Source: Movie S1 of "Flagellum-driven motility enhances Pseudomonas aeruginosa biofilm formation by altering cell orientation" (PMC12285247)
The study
The authors pump suspensions of P. aeruginosa PA14, either wild-type or mutants affecting the flagellum or pili, through straight microfluidic channels (400 µm wide, 60 µm deep) with PDMS sidewalls. They track single cells and measure biofilm at different flow rates and fluid viscosities.

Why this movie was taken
It is the wild-type (motile) example in the single-cell tracking near a sidewall; a separate movie shows a non-motile mutant. Cells carry GFP (green). In the matching figure, the broad green blur is biofilm slightly out of the focal plane. Epifluorescence, 60× objective, high-speed camera stated as 200 frames per second. The text links this movie to the low wall shear stress condition, 12 mPa, at about 22 °C. The printed clock runs from 0 to 0.5 s over 51 frames. Scale bar 10 µm. The caption does not explain the white box, and flow direction is not stated.

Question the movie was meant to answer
How do wild-type cells move, and how are their long axes oriented, in flow near the sidewall and biofilm?

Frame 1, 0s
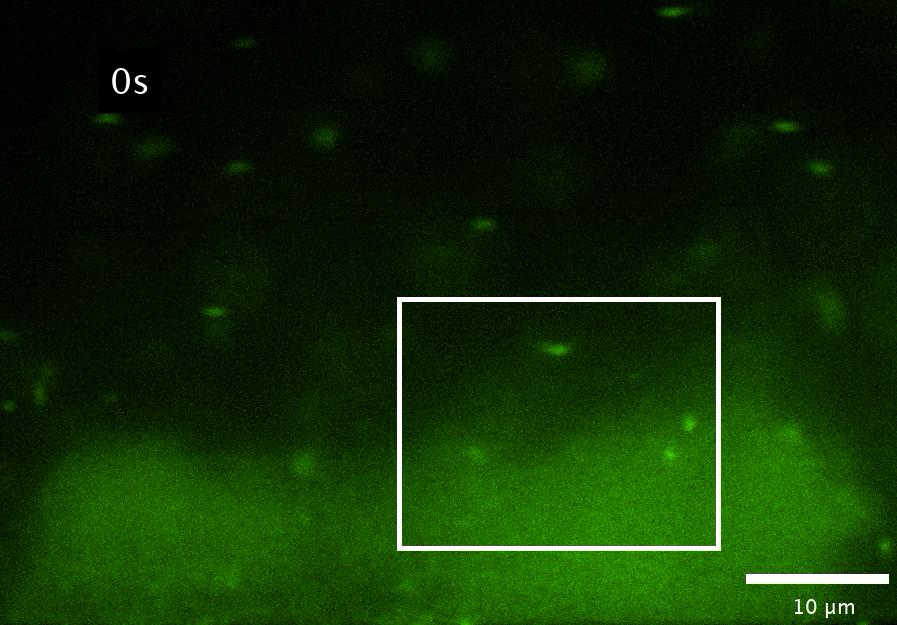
The system is a *Pseudomonas aeruginosa* population split between swimmers suspended in flow and a biofilm settled along the sidewall. Each GFP-filled rod normally swims by rotating a single polar flagellum, while type IV pili help it hold on to surfaces. Flow is slowest at the wall and faster away from it. From work on rods in shear, this gradient should turn a cell end over end, quickly when it lies across the flow and slowly when it lies along it, so even passive rods spend most of their time aligned. Swimming adds a velocity along the cell's own axis, so a tilted swimmer can cross streamlines toward or away from the biofilm. The movie asks how these effects combine at low wall shear stress.

At the start, the biofilm forms uneven mounds, seen as a broad GFP blur, with open fluid beyond. Most sharply focused cells there, about 2 µm long, lie nearly parallel to the wall, including one just above the biofilm, although motion during the exposure could exaggerate this. A blurred cell beside the right-hand mound and another near the left edge stand steeply. Compact spots over the biofilm may be attached cells or rods seen end-on. A single frame cannot separate swimming from drift.

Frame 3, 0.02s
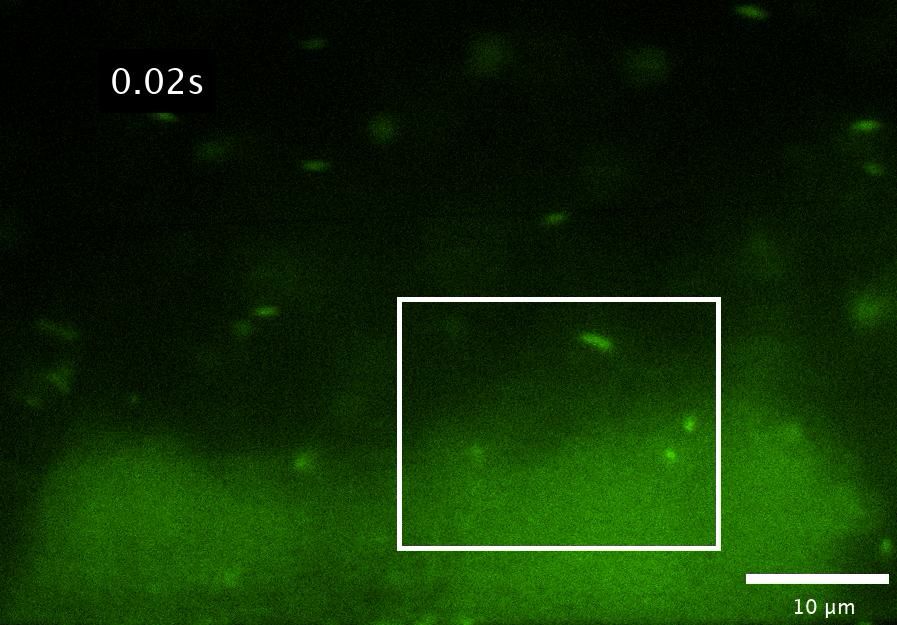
Flow carries the suspended population downstream while at least one cell near the biofilm reorients too quickly for shear alone. All the freely moving cells travel toward the right, which sets the flow direction. Those far from the wall cover about 5.5 µm in 0.02 s (near 275 µm/s), against about 2.8 µm (140 µm/s) for the boxed cell, showing the velocity gradient directly. These speeds exceed typical *Pseudomonas* swimming, so drift dominates.

The boxed cell tips its downstream end away from the biofilm, then swings it toward the biofilm by roughly 30° within 0.01 s. At 12 mPa in a water-like medium, shear should turn a rod at most about 7° in that time, and always in one sense. The reversing swing is probably body wobble driven by flagellar rotation. The cell also moves about 0.5 µm away from the wall, though wobble could contribute. The compact spots over the biofilm stay put, supporting attachment.

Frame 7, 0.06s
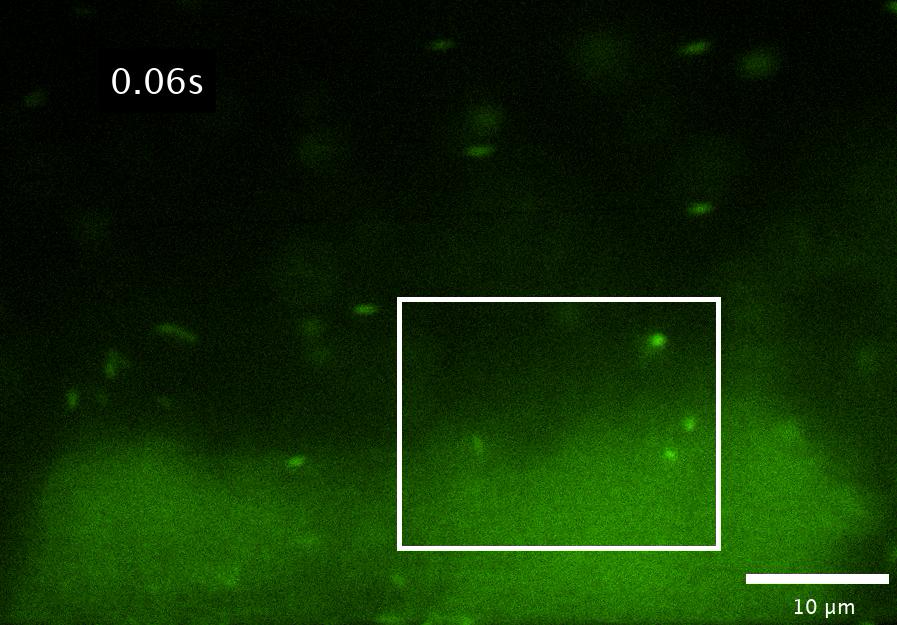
The boxed swimmer turns out of the imaging plane while still drifting downstream. By 0.04 s its rod has shortened to a compact, brighter spot and it stays nearly end-on, so its GFP now stacks along the line of sight; defocus would dim it. Its long axis thus points largely along the channel depth. Planar shear at the sidewall should not turn an aligned rod this way, so flagellar steering or wobble is probably involved, and the earlier swing may have belonged to this three-dimensional turn. Its downstream speed falls from about 140 to 105 µm/s at unchanged wall distance, as expected if thrust had aided drift and now points into the depth, though a slower layer would do the same.

Cells farther out stay near wall-parallel at 250–290 µm/s, while two near the left mound stand steeply at 70–90 µm/s. A cell at that mound's downstream shoulder shifts about 0.5 µm upstream, either pivoting on an attached pole or swimming in sheltered fluid.

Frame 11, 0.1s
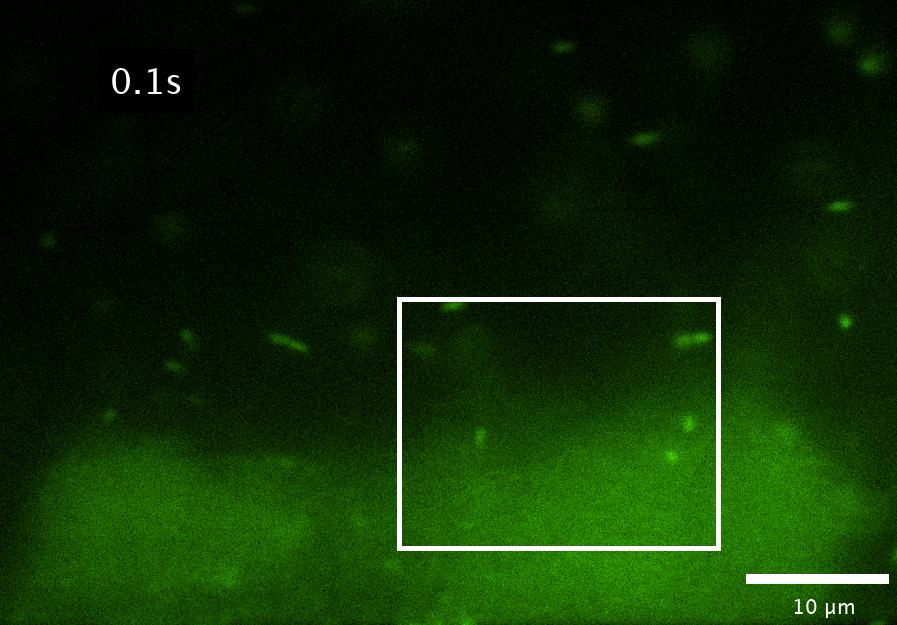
The boxed swimmer turns back into line with the wall. Its downstream end is sharp first while its upstream half stays blurred, so the rod swings up through the depth. By 0.1 s it lies in focus, about 2.4 µm long and within roughly 10° of the wall. Its drift drops to about 60–85 µm/s at unchanged wall distance. Possibly it turned over and now swims against the flow, but a slower layer is not excluded.

Neighbouring swimmers cross streamlines in opposite directions. Near the left mound, one of two previously overlapping cells moves 1.6 µm away from the wall while the other holds its distance, and a steep cell closes on the biofilm by about 1 µm. Such divergence favours self-propulsion over deflection of flow by the mound.

The cell at that mound's shoulder creeps another 0.6 µm upstream while fading, now favouring swimming in sheltered fluid. On the upstream flank of the right-hand mound, an upright cell that looked attached rocks and creeps about 0.5 µm away from the biofilm, making about 1 µm since 0.02 s, with almost no drift. It is therefore not firmly pinned, and may be working loose or swimming outward in slow fluid.

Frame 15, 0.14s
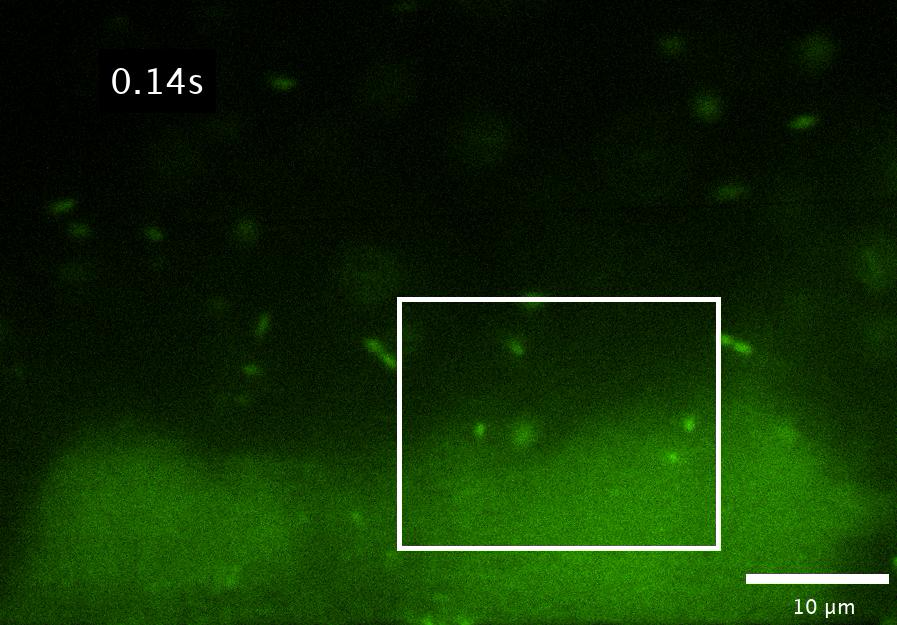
Wild-type swimmers reorient across the shear and use the tilt to change wall distance. Upstream of the box, a roughly 2.8 µm rod steepens from about 20° to about 40°, rocking by some 10° between frames, with its downstream end toward the biofilm. It moves about 0.8 µm toward the wall while drifting at 160 µm/s; thrust of about 30 µm/s along its axis would suffice. The cell earlier seen leaving the left mound passes through upright, turning roughly 75° in 0.03 s. That is the sense shear imposes but several times its rate, so flagellar steering or wobble is probably involved.

The boxed swimmer stays wall-parallel until 0.13 s, then dips about 25° toward the mound. It drifts at only 75 µm/s, half the speed of cells at similar wall distance. Upstream swimming remains possible, but the mound just beneath it could also slow the local flow.

A barely drifting cell comes into focus over the biofilm, probably swimming or tilting through the depth in sheltered fluid.

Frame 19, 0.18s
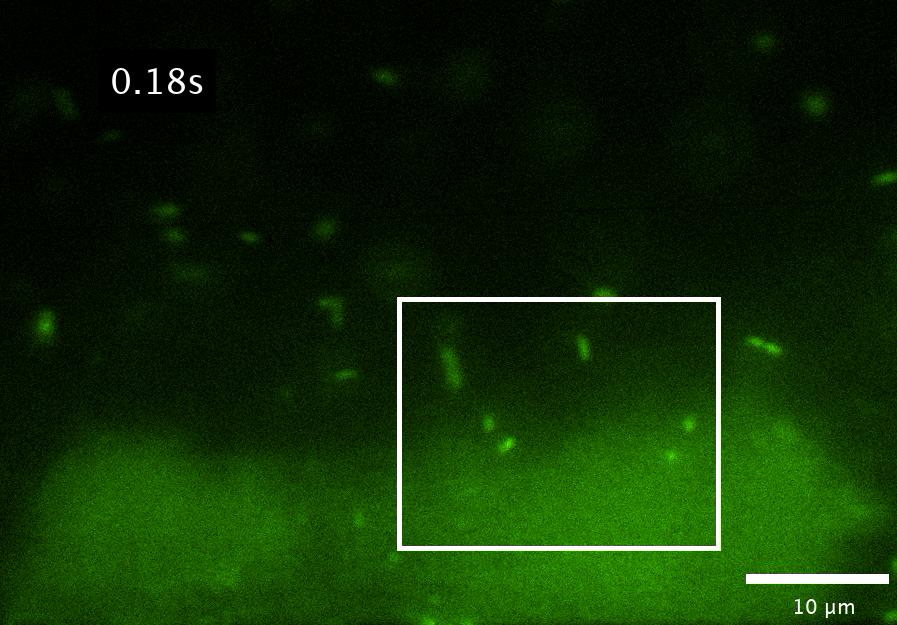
Self-propulsion now beats the flow in the sheltered fluid over the biofilm. The cell that was coming into focus there sharpens and moves about 1.1 µm upstream and 0.7 µm toward the biofilm, near 35 µm/s, with its long axis along that path. This is within the 45 ± 10 µm/s swimming speed measured for PA14 elsewhere (PMC7275075). The upright cell that has been climbing off the biofilm, about 2 µm away, gains another 0.4 µm outward and starts to drift downstream. Their opposite motion alone does not exclude an eddy, since the upstream mover lies nearer the wall; its travel along its own axis is the better evidence for swimming.

Farther out, drift still dominates and shear tilts the swimmers. The long rod now in the box steepens from about 40° to 70° while drifting at 125 µm/s and approaching the wall by 0.9 µm. That is the shear sense, but most of the turn comes in the last 0.01 s. A shorter rod ahead of it first tilts back toward the wall-parallel, then swings steep by over 30° in 0.01 s, so wobble probably rides on the shear rotation.

The swimmer above the right-hand mound rocks back to wall-parallel, then dips again. It slows to about 50 µm/s, and its midline constriction suggests it is dividing.

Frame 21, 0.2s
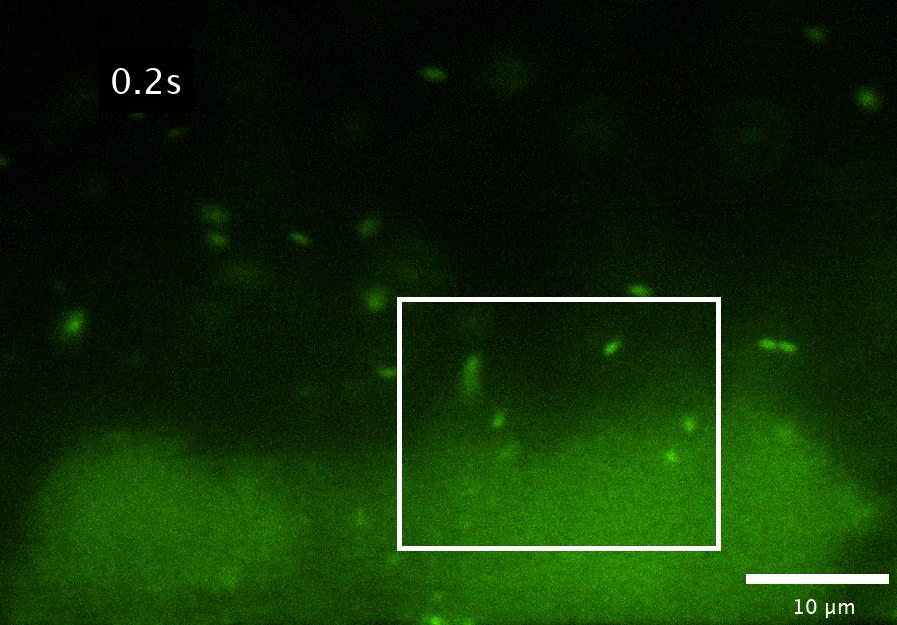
Swimmers in the box now complete the shear-driven turn, passing through upright so that their downstream ends point away from the biofilm. The long rod swings about 25° and the shorter rod ahead of it about 65°. Both turn in the shear sense, but shear at 12 mPa in water could supply at most about 14° in this time, so wobble or flagellar steering probably adds to it. The long rod still approaches the wall by about 0.3 µm, while the dividing-looking cell levels out against the shear sense, which passive rotation in simple shear would not produce.

Over the biofilm, the upstream swimmer stops advancing upstream and fades, probably by moving or turning through the depth. The cell that climbed off the biofilm now drifts about 0.7 µm downstream, near 50 µm/s, so it has come free into moving fluid. The two remaining compact spots stay put, as attached cells would.

Drift in the outer stream now spans about 150–180 µm/s. The fastest cells have left the view, and others at similar wall distances already moved at about 170–200 µm/s in the first 0.06 s, so the spread more likely reflects different depths in the channel than slackening flow.

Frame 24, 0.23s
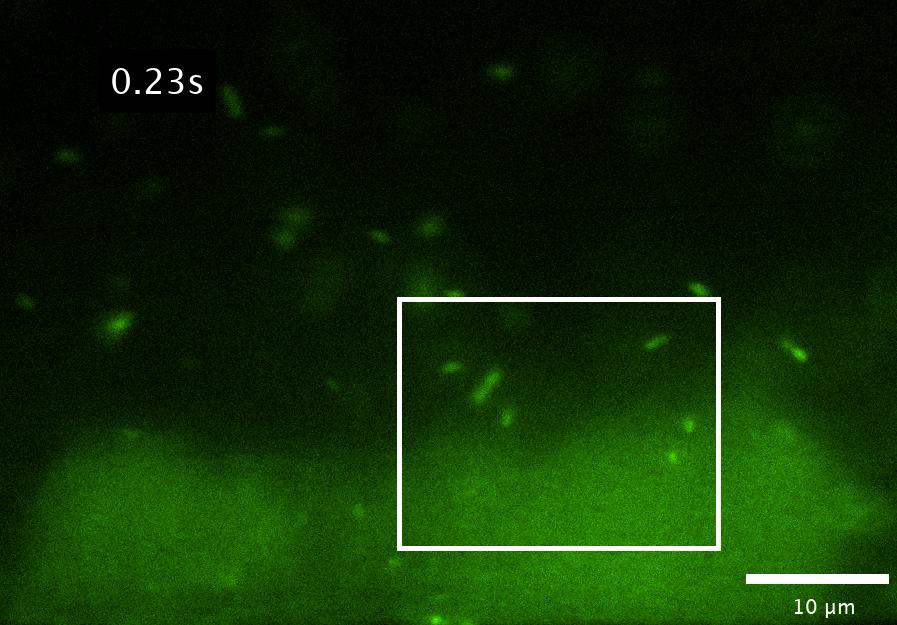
The long rod in the box slows and leans over downstream as it nears the biofilm. Its drift falls from about 70 µm/s in the previous 0.02 s to about 35 µm/s, while its tilt drops from near-upright to about 50° in the shear sense. Its biofilm-side pole advances only about 0.4 µm downstream while its outer pole swings about 1.7 µm, so that pole or its flagellum may be dragging on something. Upstream swimming, which would also explain its 0.9 µm approach to the wall, is another candidate. A cell entering behind it, slightly farther from the wall, drifts at about 145 µm/s, too large a gap for swimming alone, so slower depth may contribute.

Body wobble persists. The shorter rod ahead steepens against shear, then drops about 30° in 0.01 s, and the dividing-looking cell dips from near-level to about 40°, mostly in the last 0.01 s, although shear turns aligned rods slowest.

Farther out, drift spans about 150–220 µm/s at similar wall distances, again as expected for cells at different depths.

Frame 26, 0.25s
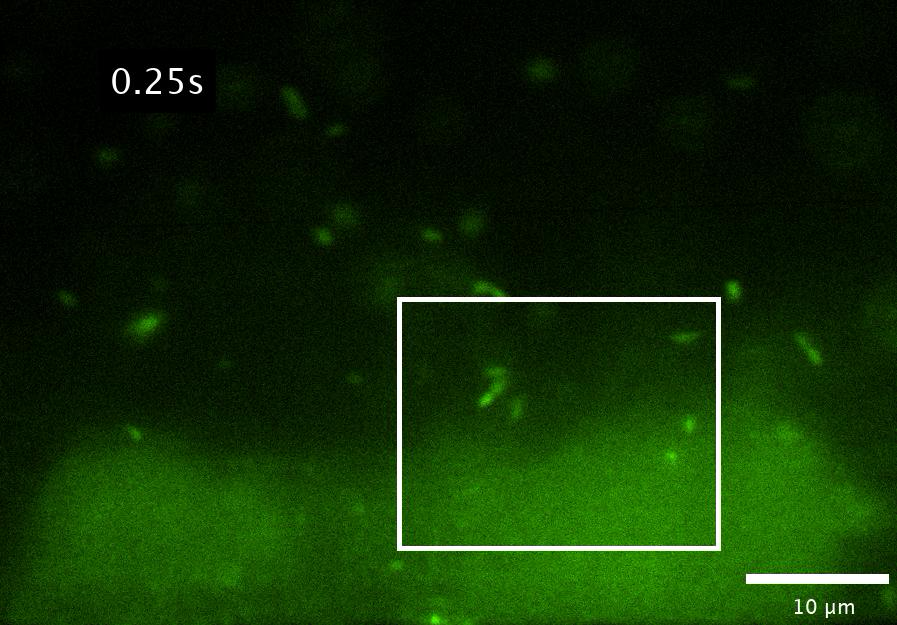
The long rod in the box is now nearly arrested while flow carries its neighbour onto it. It drifts at only about 25 µm/s and leans roughly 10° further downstream, while the follower holds about 155 µm/s until their images overlap. Both are fairly sharp, so a depth difference is a weaker explanation than before. The rod is more likely held, perhaps by its flagellum, a pilus or a biofilm strand, though none is visible. The follower has not yet been deflected, so contact is unproven.

Just below them, the steep cell that earlier left the biofilm climbs another 0.6 µm outward, along its axis, while drifting about 45 µm/s. This completes a departure of about 3 µm from where it first sat, most simply explained by swimming, since the attached spots nearby do not move.

Other swimmers turn in the shear sense. One just outside the box goes from about 30° to nearly upright, well beyond the 14° shear allows. The dividing-looking cell steepens by about 20°, and the shorter rod levels out. A cell atop the left mound sharpens and tilts while barely drifting, suggesting attachment or shelter.

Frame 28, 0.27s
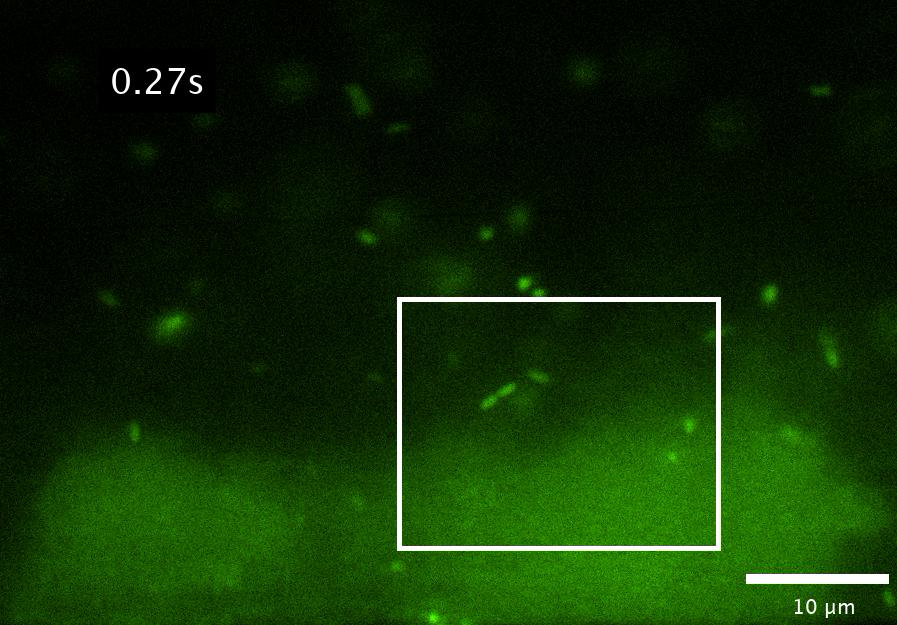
The long rod in the box now pivots as if held by its biofilm-side pole. That pole shifts by no more than about 0.3 µm while its outer pole sweeps nearly 1 µm downstream, lowering its tilt from about 50° to 33°. This strengthens the case for a tether over upstream swimming, though none is visible. A dim gap at midlength suggests the rod is a cell near division, or two cells end to end.

The follower passes at about 150 µm/s, barely slowed or deflected, so their overlap was probably a near miss, perhaps at slightly different depths. The steep cell beneath them moves another 0.7 µm outward and fades, consistent with swimming out of focus.

The cell atop the left mound swings roughly 40° to upright, in the shear sense, three times faster than shear alone allows. Its middle moves no more than about 0.1 µm, whereas a rod swinging about one pole would shift its middle by about 0.5 µm. It therefore spins about its own centre, held near midlength or in still fluid. The dividing-looking swimmer also steepens, by about 15°. Far-out drift now reaches 280 µm/s.

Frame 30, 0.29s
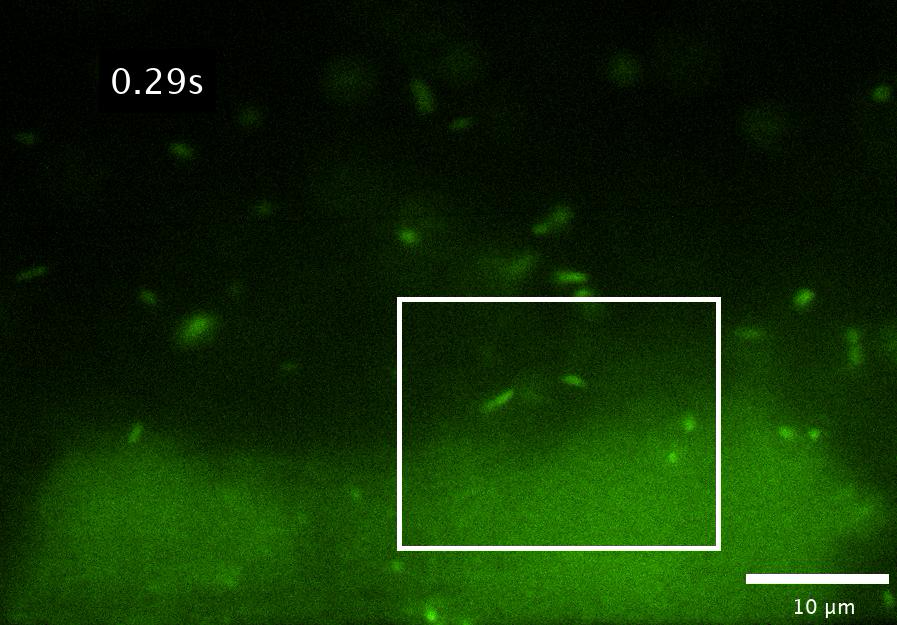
Shear has now nearly laid down the long rod in the box, and the rod stays held. Its downstream drift has stopped, its biofilm-side pole moves no more than about 0.2 µm, and its outer half settles about 0.4 µm toward the biofilm. The tilt eases only from about 36° to 32°, as expected for a pivoting rod, because the shear torque weakens near alignment. Its biofilm-side half dims, so it may also be tipping through the depth. The follower moves clear at about 120 µm/s, supporting a near miss.

Swimmers farther out swing from nearly end-on into the imaging plane. One just outside the box becomes a 2.4 µm wall-parallel rod within 0.02 s while drifting at about 165 µm/s, too fast a turn for shear alone, so flagellar steering or wobble probably contributes.

The dividing-looking cell beyond the box comes upright in the shear sense, at roughly the rate shear allows, and shows two lobes. The cell atop the left mound leans past upright without drifting, consistent with attachment or shelter.

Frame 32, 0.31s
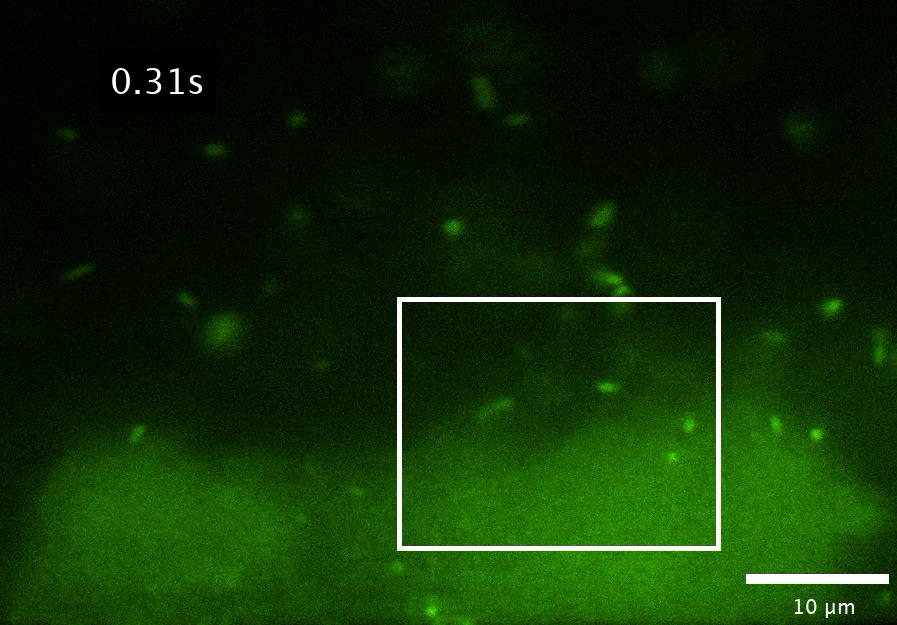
The long rod in the box stops behaving like a rod pinned at one pole: it shifts bodily about 0.5 µm toward the biofilm and slightly upstream, near 25–35 µm/s, while easing from about 33° to 25°. Its biofilm-side pole moves with it, so my earlier fixed-pole pivot is too simple. Pilus retraction, about 0.2 µm/s in labelled P. aeruginosa (PMC11868832), is far too slow. Swimming toward the biofilm in a slower layer, or on a slack tether, fits better. The rod also fades, suggesting motion or tilt through the depth.

Beyond the box, a cell leaves the right-hand mound. It had sat blurred on that mound's downstream shoulder since the start; now it swims about 1 µm upstream and outward, elongating along that path, while its neighbour barely moves. This again favours flagellar thrust over a shared eddy.

In the faster stream, the rod just outside the box dips about 25° in the shear sense while drifting near 135 µm/s, too fast for passive turning of an aligned rod. The left-mound cell leans further downstream but stays put.

